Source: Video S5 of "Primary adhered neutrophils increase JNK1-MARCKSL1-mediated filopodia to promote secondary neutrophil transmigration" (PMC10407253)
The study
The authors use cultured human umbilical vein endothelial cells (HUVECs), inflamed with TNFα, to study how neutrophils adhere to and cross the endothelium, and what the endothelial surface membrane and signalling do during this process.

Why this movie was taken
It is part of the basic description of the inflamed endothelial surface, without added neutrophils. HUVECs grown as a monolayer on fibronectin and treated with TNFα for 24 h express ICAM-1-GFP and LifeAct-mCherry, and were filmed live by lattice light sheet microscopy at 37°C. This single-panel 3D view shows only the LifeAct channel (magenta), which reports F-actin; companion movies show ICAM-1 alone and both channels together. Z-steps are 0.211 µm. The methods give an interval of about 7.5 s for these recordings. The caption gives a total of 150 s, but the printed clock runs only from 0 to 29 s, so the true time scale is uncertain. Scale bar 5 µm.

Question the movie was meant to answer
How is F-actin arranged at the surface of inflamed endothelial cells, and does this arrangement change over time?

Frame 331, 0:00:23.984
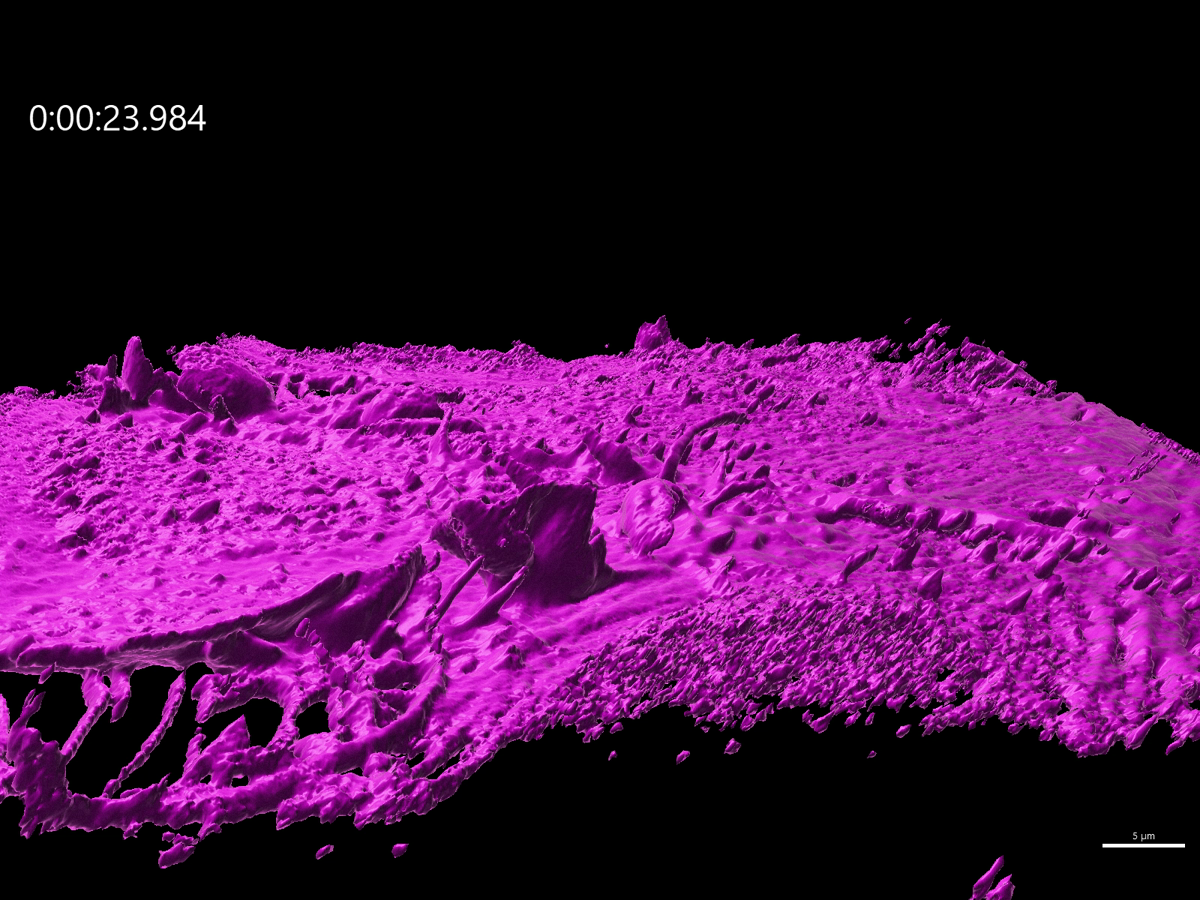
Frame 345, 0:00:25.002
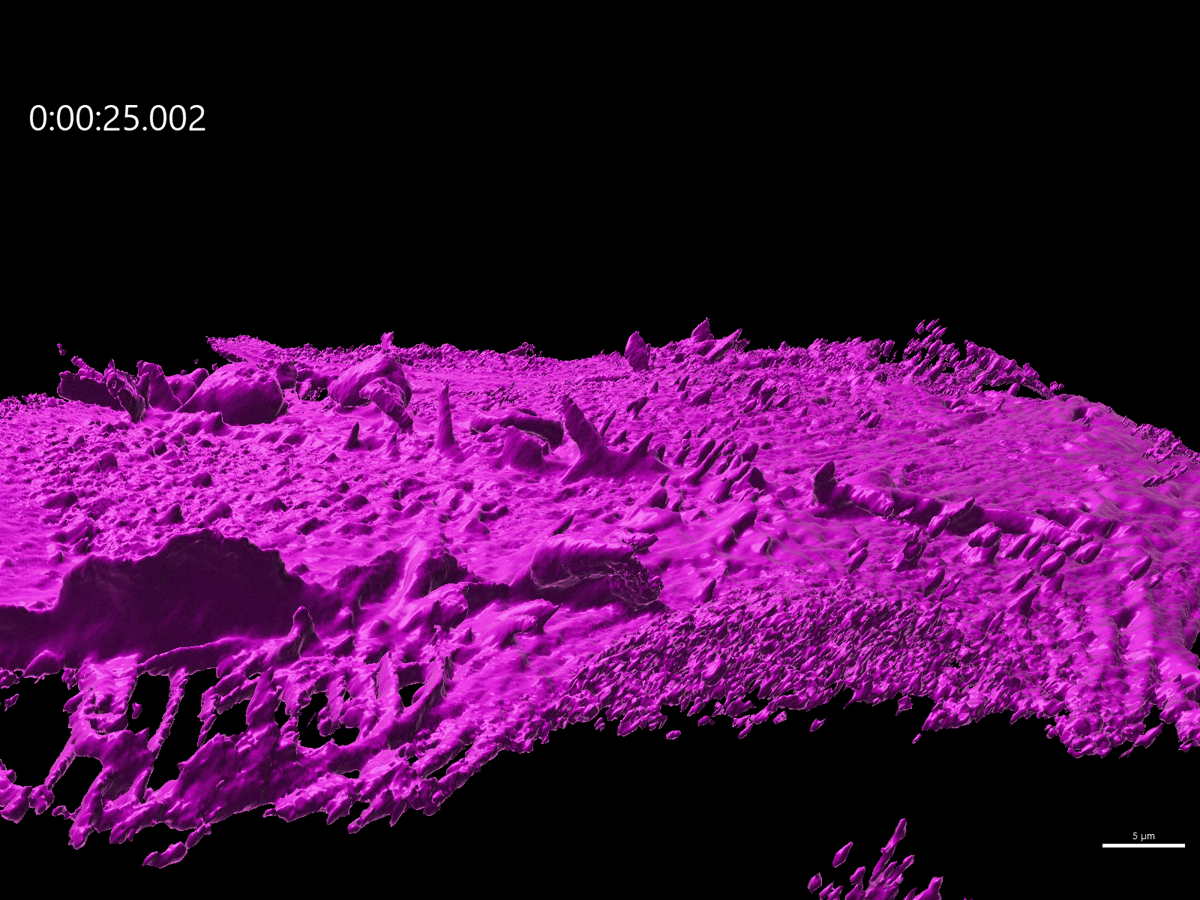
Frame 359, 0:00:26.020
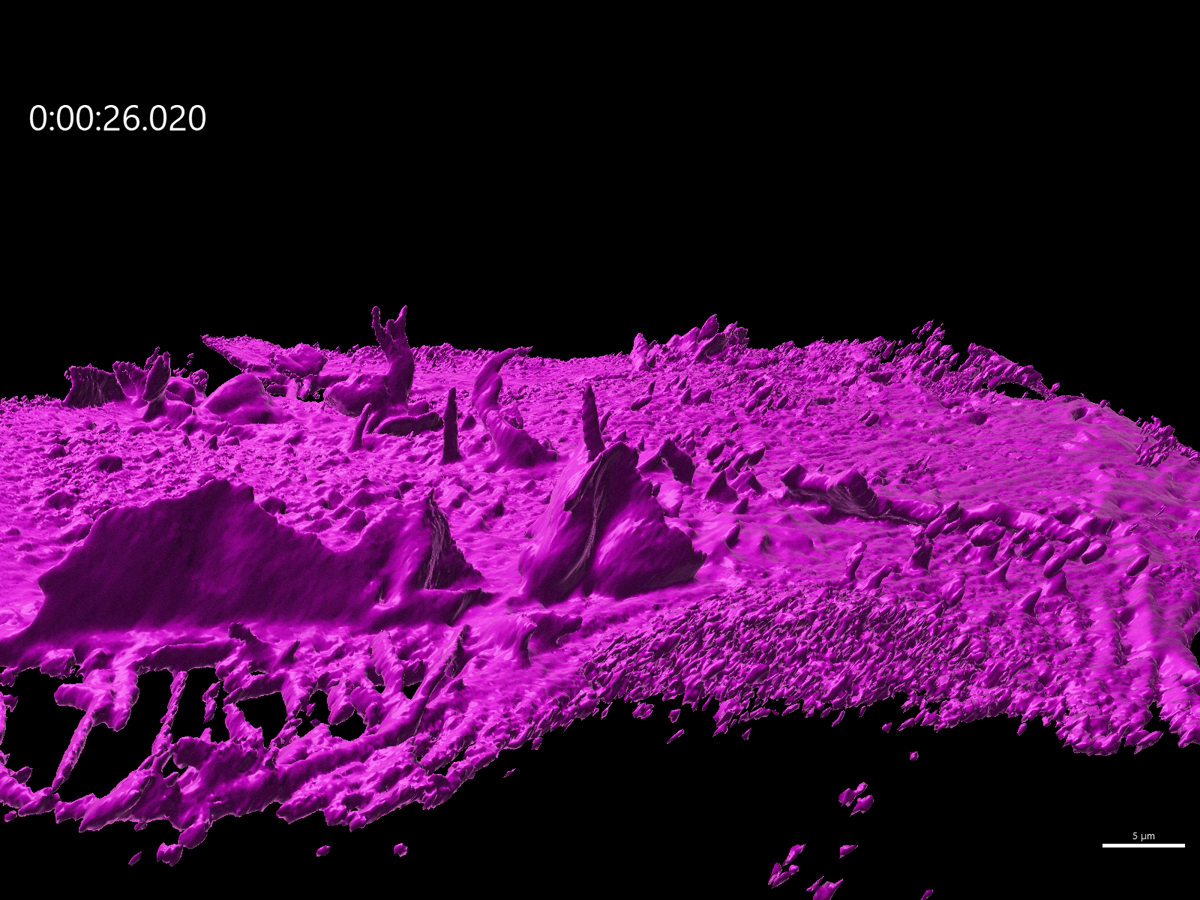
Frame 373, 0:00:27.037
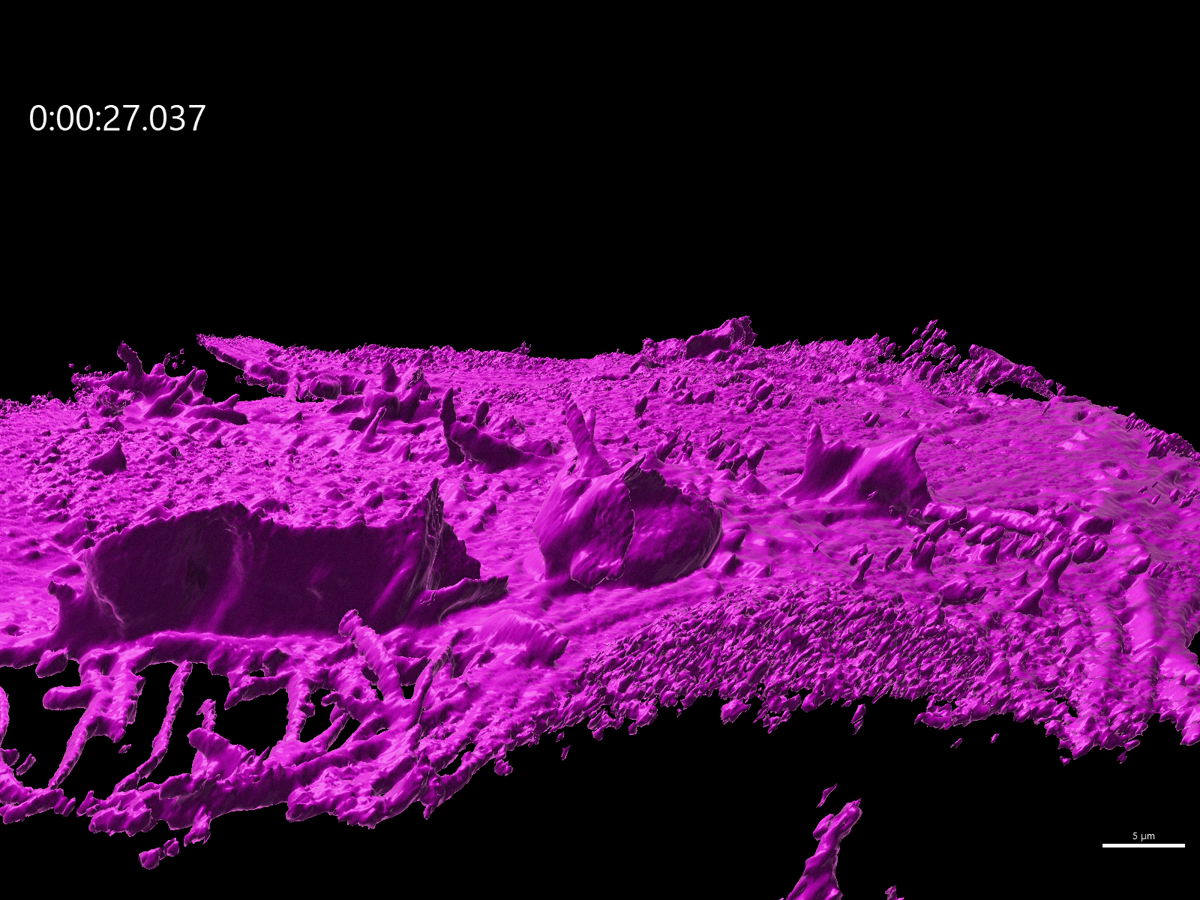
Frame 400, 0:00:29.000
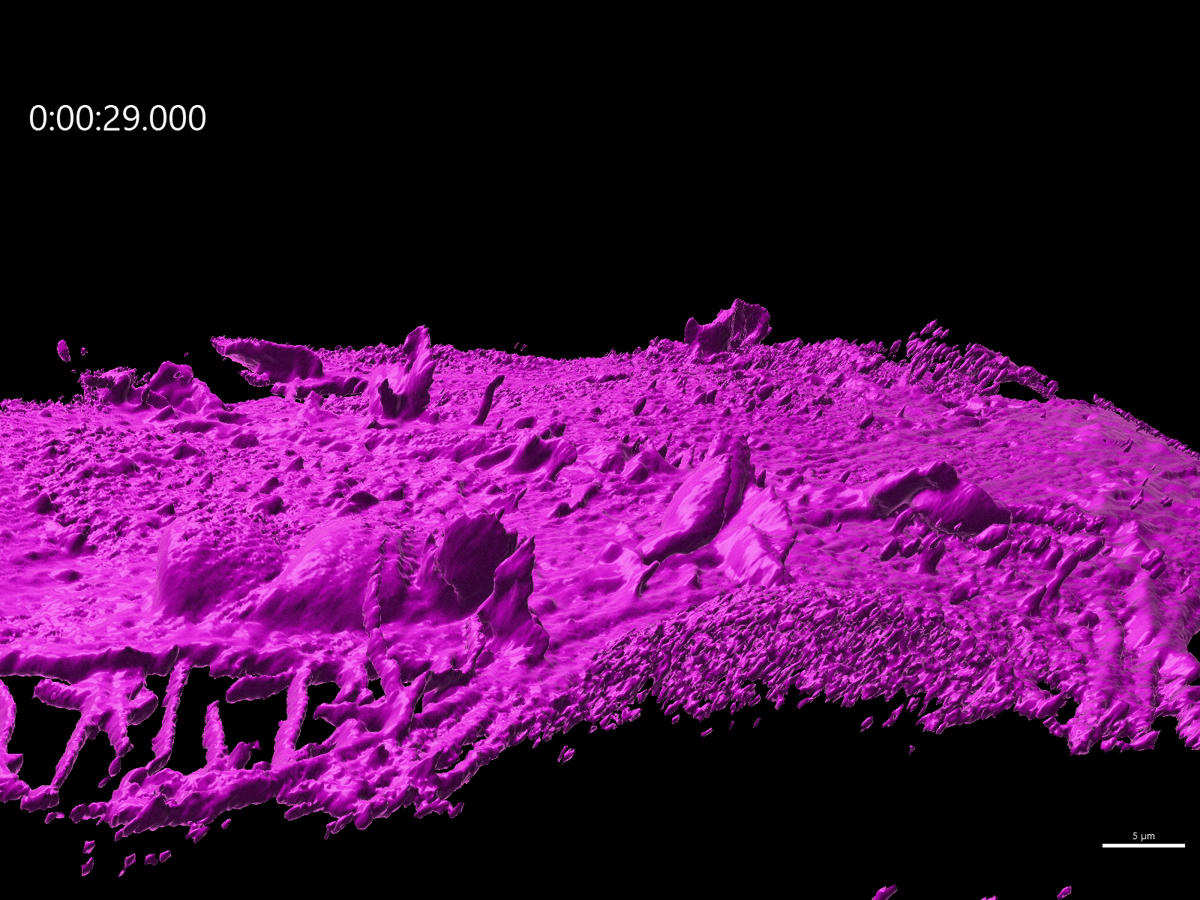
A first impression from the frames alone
The creased curtain is replaced by two domes whose edge and furrow roughly match its creases. At 27.0 s the curtain has two upright creases, one near its end and one mid-sheet. One step later it is gone, and two broad domes lie there; one dome's edge and the furrow between them fall near those crease positions. The domes persist for two time points. This cortex was smooth and showed no domes before the curtain rose, yet the domes carry cortex-like bumps that the curtain's near face lacked. The sheet may have folded backward panel by panel and draped over the cortex, perhaps trapping fluid in very large, macropinosome-like pockets. It may instead have uncovered swellings that formed behind it. The notes report the domes but not the crease match.

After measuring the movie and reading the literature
Some standing actin sheets give way to domes
In one recording of inflamed blood-vessel lining cells, 2 of 7 tall actin-filled surface sheets were clearly replaced within one imaging step by broad, bumpy domes, perhaps because the sheets folded back onto the cell as membrane ruffles are known to do.

Inflamed endothelial cells in this recording raise tall actin sheets near cell borders. The question is whether the largest one folded down, panel by panel, into two domes.

What fails comes first. The distinctive claim, that the sheet's creases became the dome edge and furrow, is not supported. Ridges lie within 12-21 pixels (about 1 um) at the base but 31-73 pixels apart higher up, and random positions match about as well. Nor do sheets generally become domes: of 7 large sheets I saw vanish, 2 left clear domes, 1 an ambiguous lobe and 4 none (unblinded hand count). The one independent recording, sampled coarsely, showed a sheet breaking into fingers and no dome.

The replacement itself is real. The 400 frames hold 30 volumes, and the sheet of frames 373-386 is gone in the next. Two broad domes occupy its place for both remaining volumes. Nearby struts moved under half a pixel, and the separately rendered ICAM-1 channel shows the domes too. One step is 5 to 7.5 s, because caption and Methods disagree. The right dome is probably young: flat cortex was visible at its place in the two volumes before the last, tallest curtain.

Two clues bear on mechanism. LifeAct is outermost on 58% of the curtain but 1% or less of the domes, while a LifeAct stripe persists at the left dome edge. The edge suggests descent from the sheet; the loss elsewhere speaks against a simple drape, unless actin was lost quickly or rendering thresholds changed the order. Second, a three-panelled curtain at the far left also becomes low domes in one step, with a LifeAct band along its base, and a dome persists there for several volumes.

I favour folding back (about 50%) over swelling left by retraction (33%), domes hidden beforehand (12%) or a rendering fault (5%). The mechanism is inference. Whether the domes contain fluid or a doubled layer needs raw vertical sections or dextran; isosurfaces hide interiors.

The source paper presents these protrusions as dynamic filopodia; neither the passages read, Figure 1, nor the supplement describes this event. Lattice light sheet studies already show sheets buckling, folding and closing in RPE-1 cells and macrophages, and junctional sheets in TNF-treated HUVECs. What remains new is a well-visible endothelial example at two sites in one recording, not a new mechanism.

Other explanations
1. Sheet retracted and left swollen cortex or cytoplasm, no pocket: about 33%. For: cortex-like bumps, ICAM-1-outermost domes, and other sheets that vanish without a dome. Against: the LifeAct edge stripe and the panelled intermediate at the far curtain.
2. Domes already stood behind the curtain: about 12%. For: at 373-386 the curtain top (y 513-533) could hide them. Against: flat cortex visible there in the two steps before that, and the far-site sequence.
3. Rendering, threshold or registration artefact making the domes: about 5%. Against: two channels, two time points, stable surroundings. As the cause of the bump texture and of the LifeAct/ICAM-1 order change it stays plausible (nested isosurfaces with unknown thresholds).
Separate question, the crease-to-furrow match: coincidence is not excluded (0.23-0.97 by random positions).

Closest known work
Nearest: PMC8042924 (opened), lattice light sheet of RPE-1 cells: dorsal sheets buckle, split, recoil and fold onto themselves when photoactivated Rac1 is switched off, leading to cup closure and macropinosomes. Same: large sheets collapsing by folding. Differs: cell type, optogenetic trigger, no TNF or ICAM-1.
PMC8355319 (opened): macrophages; a sheet curls back to the membrane and seals; without PI3K, spherical forms collapse back unsealed. Same: fold-back and rounded forms. Differs: cell type, membrane probe, internal sections shown.
PMC8437435 (opened): same group, TNF-treated HUVEC junctional membrane protrusions, Rac1- and Arp3-dependent. Same: cells, method. Differs: no fold-to-dome sequence in the passages read.
Abstract only: PMC2966440, ruffles fold back to form macropinosomes; PMC2893160, apical filopodia and ICAM-1 in TNF-activated endothelium.
Left as new: only the example itself, two sites in one TNF-treated HUVEC recording where an ICAM-1 and F-actin sheet is followed within one step by ICAM-1-covered domes.

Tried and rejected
Crease-to-furrow registration as evidence of panel-by-panel folding: chance-level. Texture contrast to identify the covering face: values overlap and bumps follow surface orientation. Drift or view change as the cause: rejected. Dome as the general fate of sheets: rejected, 2 clear of 7. Independent repeat in the neutrophil recording: none seen, coarse sampling.

